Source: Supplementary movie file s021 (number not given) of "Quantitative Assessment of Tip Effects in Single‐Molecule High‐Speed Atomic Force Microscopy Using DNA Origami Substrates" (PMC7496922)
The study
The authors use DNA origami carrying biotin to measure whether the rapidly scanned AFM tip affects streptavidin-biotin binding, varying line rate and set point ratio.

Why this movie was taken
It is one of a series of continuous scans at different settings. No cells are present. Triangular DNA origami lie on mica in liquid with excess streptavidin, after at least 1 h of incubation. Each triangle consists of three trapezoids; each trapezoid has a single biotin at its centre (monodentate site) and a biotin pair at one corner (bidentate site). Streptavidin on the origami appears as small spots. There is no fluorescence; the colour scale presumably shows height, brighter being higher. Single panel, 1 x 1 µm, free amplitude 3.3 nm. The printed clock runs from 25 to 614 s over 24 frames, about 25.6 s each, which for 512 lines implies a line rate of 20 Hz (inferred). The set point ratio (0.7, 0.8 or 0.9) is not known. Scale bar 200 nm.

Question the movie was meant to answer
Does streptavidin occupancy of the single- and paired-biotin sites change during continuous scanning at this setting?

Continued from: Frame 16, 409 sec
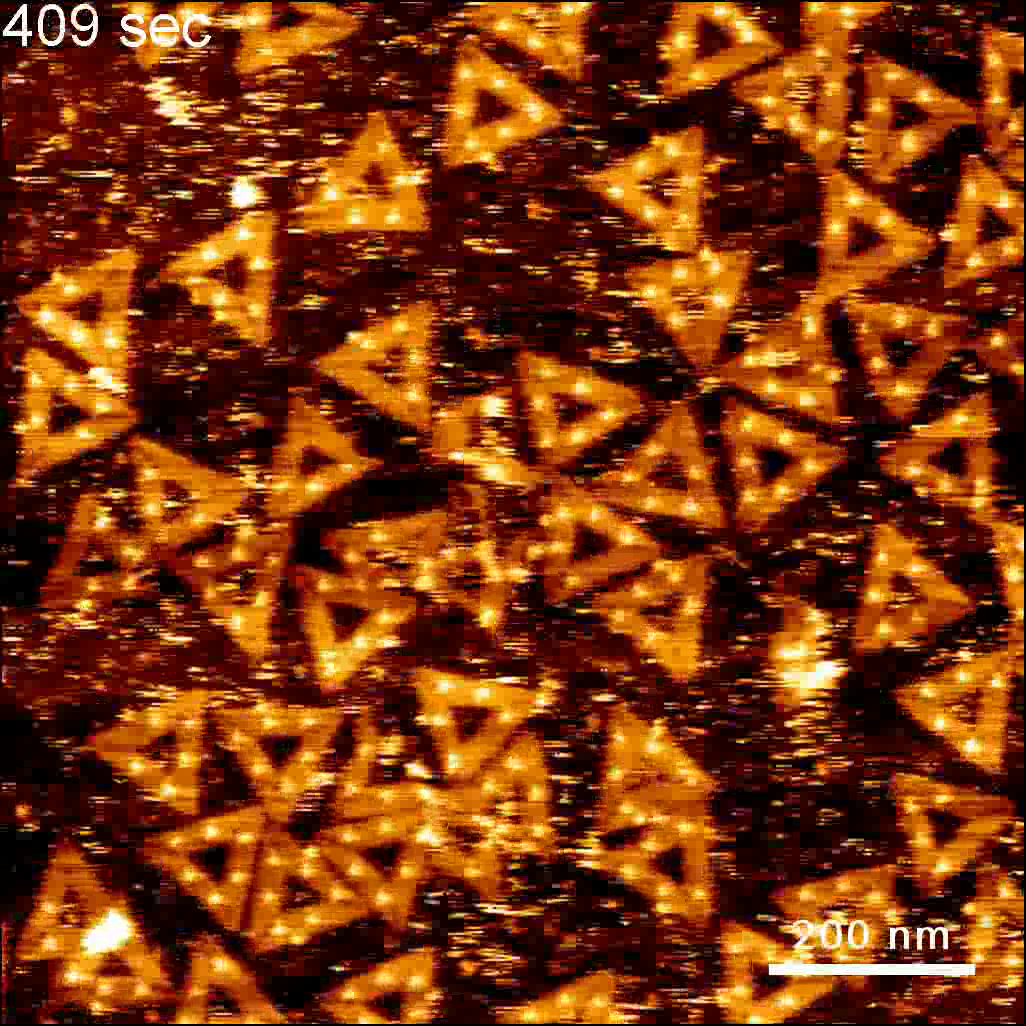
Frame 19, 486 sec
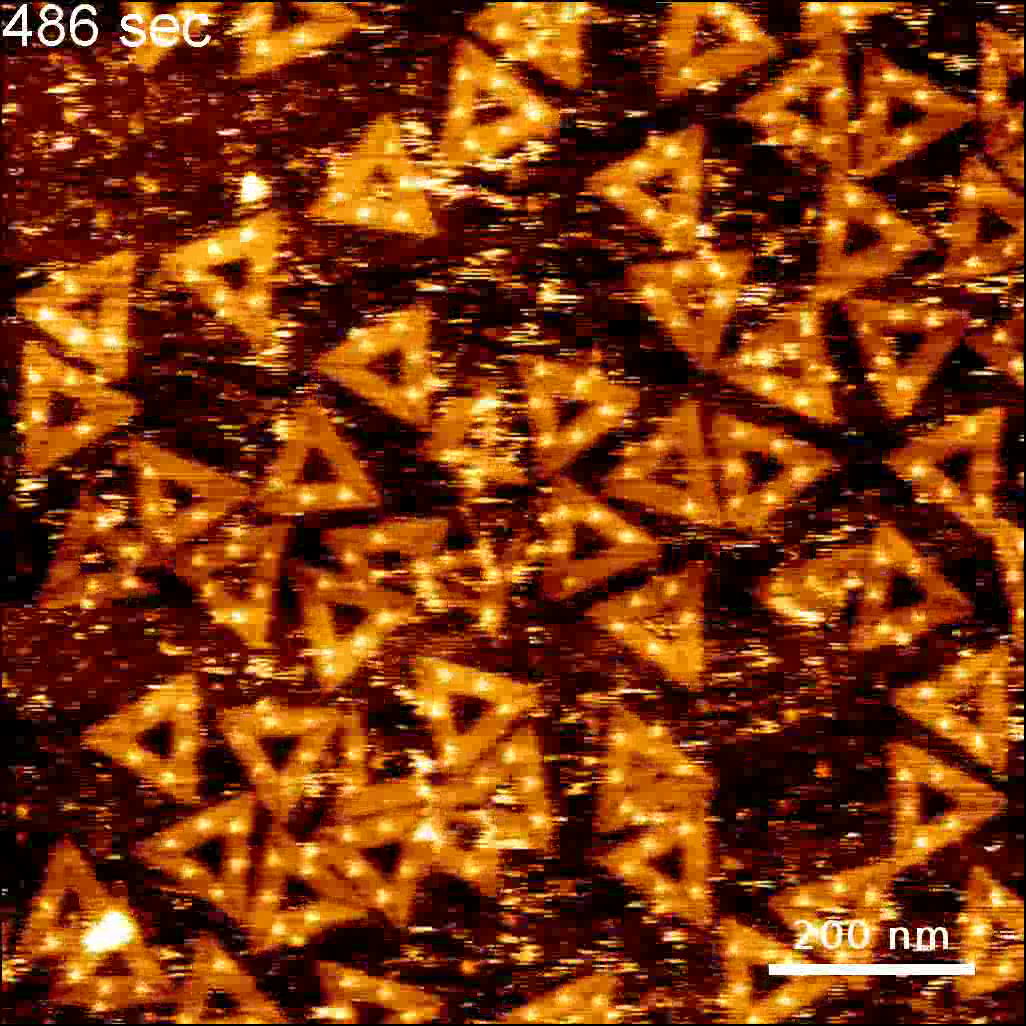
The crumpled object near the triangle right of the central group now spreads onto the mica, strengthening the view that it is a damaged origami. It is tall and elongated as it moves back toward the triangle at 435 s. At 460 s it is low and smeared, with bright scan-line streaks beside it, and by 486 s it forms a flat sheet at roughly origami height with several streptavidin-like spots. New surface contacts probably flattened it. The streaks suggest tip contact, so the tip may have opened it or pulled part away.

Intact origami also re-seat. One left of centre swings to point up by 435 s and holds, carrying only about three streptavidins as it did before the swing. Another at lower right turns to point right by 460 s. The six-spot origami in the central group appears to pivot at 435 s, returns by 460 s and presses closer to its left neighbour, still carrying about six.

That left neighbour is losing its own: it had about five streptavidins at 409 s, one along its base is gone by 435 s and another, on its right arm, by 486 s. Two touching origami therefore fare differently under the same scanning, which points to chance loss at single sites rather than wholesale stripping.

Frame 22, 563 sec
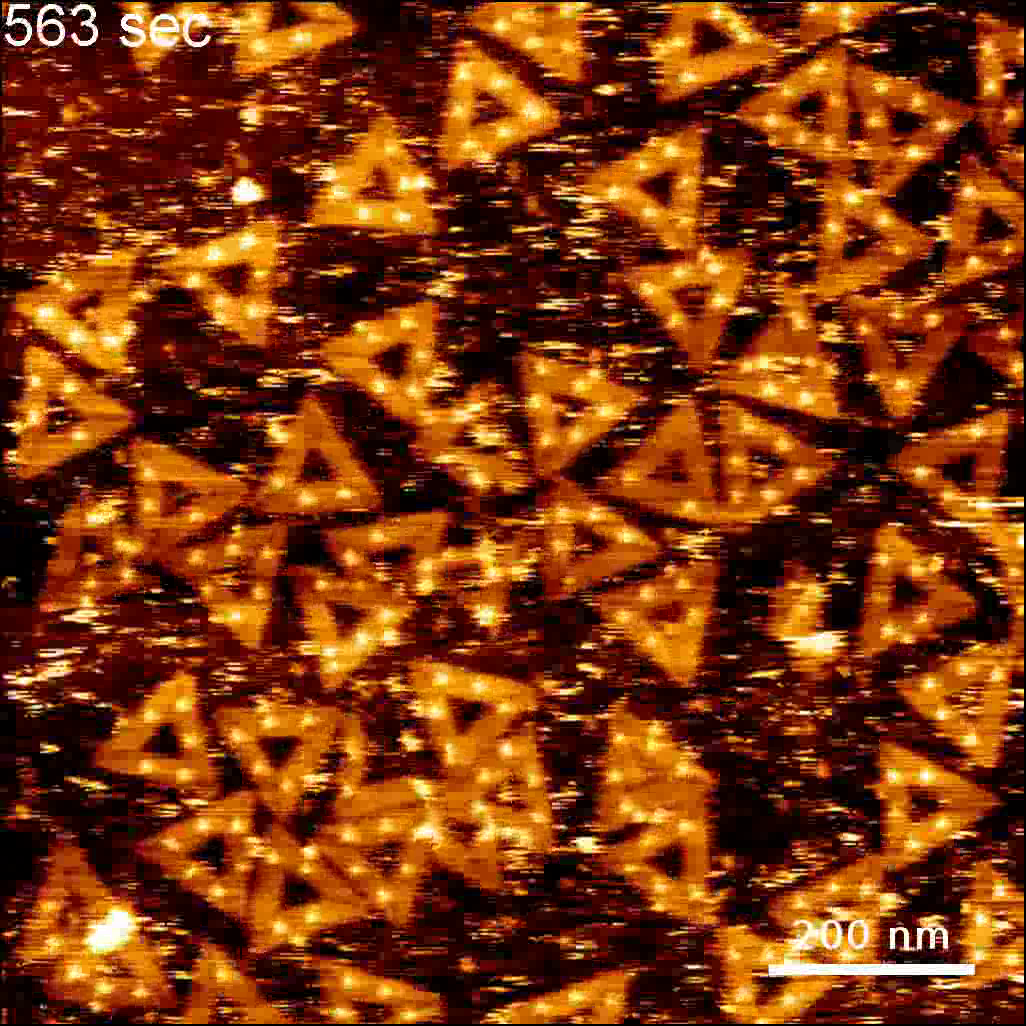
The damaged origami fails to stay flat, so its surface contacts are too weak to hold it. The sheet of 486 s becomes tall, broken pieces at 512 s and separate streaks at 537 s, then a narrow, tall body with a bright clump at one end by 563 s. Its flexible remains are probably repeatedly lifted, folded or dragged by the tip, though free thermal motion could look similar.

Intact origami pivot but stay whole. The right-hand member of the central group swings to point down at 537 s and is back pointing right at 563 s, carrying about six streptavidins throughout. The triangle beside the damaged one points up at 537 s, then right again, keeping most of its spots. These returns suggest that neighbours leave only a few favoured poses.

Most streptavidin-biotin bonds survive this slippage, but losses go on. The left neighbour of the six-spot origami drops to about two streptavidins by 563 s, from five at 409 s, and a downward-pointing origami at lower left loses one from the middle of an arm by 563 s. Neither had refilled its lost sites by then, despite free protein, so loss is outpacing rebinding at these sites.

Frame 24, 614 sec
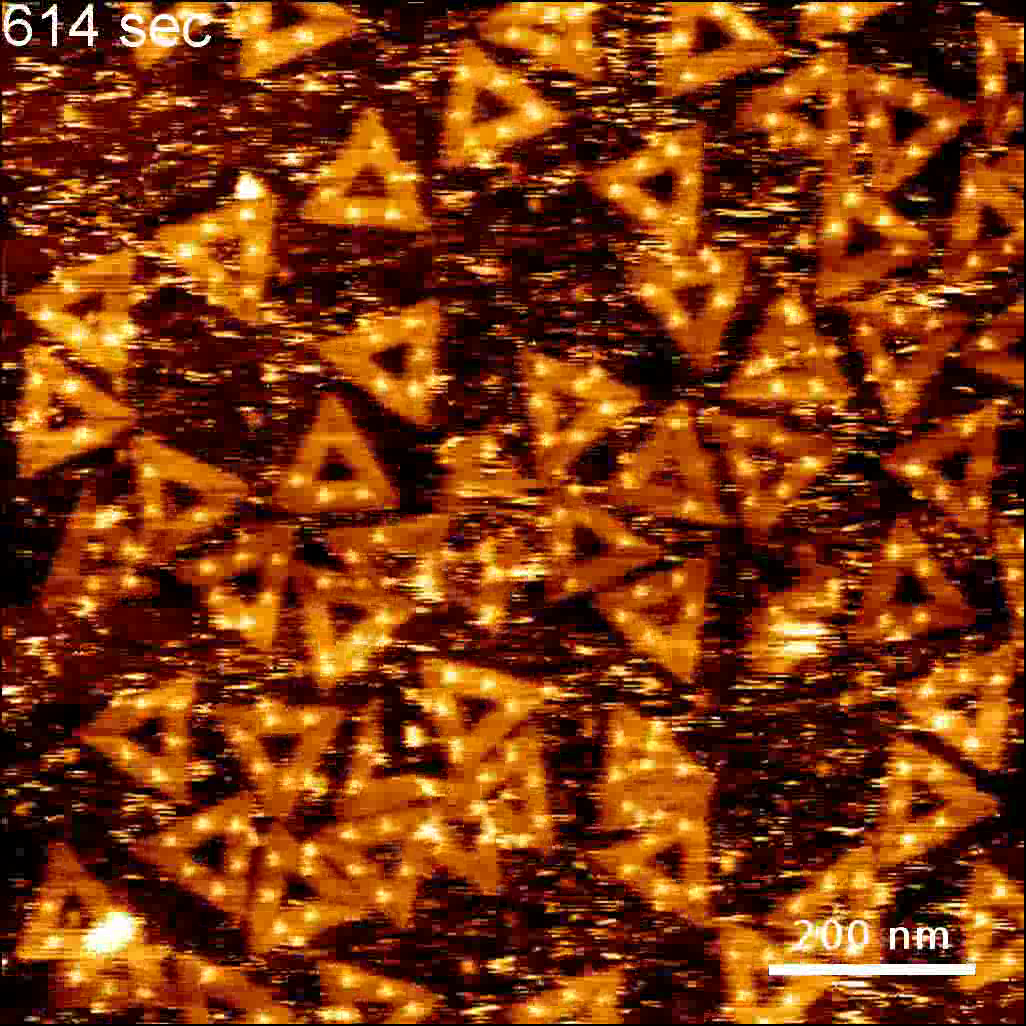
Streptavidin is still widely bound at the end of about ten minutes of scanning, but there is measurably less of it: well-resolved origami carried about 5.3 of six on average in the first four scans and about 4.7 in the last four. The loss is built from single sites going dark one at a time, and almost none refill. The origami left of centre shows this best. It slides slightly at 614 s with only about three streptavidins on and near its base, where it had six until 179 s, so its bare arms reflect loss, not biotins missing from the start.

The DNA origami keep slipping on the mica. The right-hand member of the central group holds its pose at 588 s and swings to point down again only by 614 s, with most of its six streptavidins. The origami beside the damaged one ends pointing up again, with most of its spots, so both revisit earlier poses. At upper left, a loaded origami shifts against a tall clump that barely moves, so that clump is better anchored.

The damaged origami spreads into a broad, streaked patch, another reversible shape change. Without an unscanned area for comparison, the movie alone cannot say how much of the loss the tip caused.

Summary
DNA origami display biotins that hold streptavidin, a tetramer whose strong biotin bonds normally last hours to days. By 25 s the origami are already heavily loaded, most with four to six streptavidins, and most sites are still filled at 614 s. Yet loading falls slowly: 26 well-resolved origami average about 5.3 streptavidins in the first four scans and 4.7 in the last four. Sites go dark one at a time from about 150 s onward and nearly all stay dark. The contact between DNA and mica is weaker still, probably cation bridges loosened by heat or the tip. Origami pivot and slide from the first minute, carrying their streptavidins with them. An upper-left origami turns repeatedly before 230 s, others near the right edge turn between 102 and 281 s, and the right-hand member of the central group keeps about six streptavidins as it swings back and forth from 537 to 614 s. Crowded neighbours probably limit these moves. A damaged origami flattens by 486 s, then lifts, breaks into streaks and spreads again by 614 s. Mobile material on the mica, probably streptavidin, persists to the end.

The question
The movie answers it in part: occupancy declines modestly, from about 89% to 78% of designed sites. At least 16 sites that were filled at the start end empty, against one clear filling of an empty site (right of centre, by 153 s). The streptavidins sit at two distances from the origami centre, about 27 and 40 nm, which I take to be the trapezoid centres (single biotins) and the corners (pairs). About 11 of 70 inner sites and 5 of 68 outer sites are lost. That leans toward single biotins being weaker, but the numbers are too small to establish it here. In a faster scan of the same series (s015) the inner sites are emptier than the outer ones, as this assignment predicts. The middle origami of the central group keeps about five streptavidins for most of the movie; its bare lower arm was bare from the start. Exchange within one 26 s scan would be missed, and the set point ratio is unknown.

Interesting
1. Loss here, roughly 2 × 10⁻⁴ per filled site per second, is far faster than the free streptavidin-biotin off-rate of about 10⁻⁶ per second [PMC11475364], and excess protein hardly refills it. The tip may break bonds and hinder return, or pull out the biotin strand so that nothing can rebind. Elsewhere, fast scanning strips streptavidin held by one biotin more than by two [PMC11475364]. My confidence in the loss is high, in the tip as cause moderate. Imaging an unscanned neighbouring area at 614 s, then pausing the scan to watch for refilling, would test both.

2. Slippage and loss look separate. The origami left of centre falls from six to about three streptavidins by 358 s, before its large turn at 435 s, while the right-hand member of the central group swings repeatedly and keeps about six. Stronger anchoring, for example with nickel, should then stop the pivoting without stopping the loss. My confidence is moderate.

3. Streaks on open mica persist while narrow gaps between origami look emptier. Loosely adsorbed streptavidin may form a surface reservoir for rebinding, perhaps excluded from the gaps by charge or space. My confidence is low, since line levelling can darken gaps and refilling is rare. Scans without streptavidin, after washing, or at higher salt would test it.

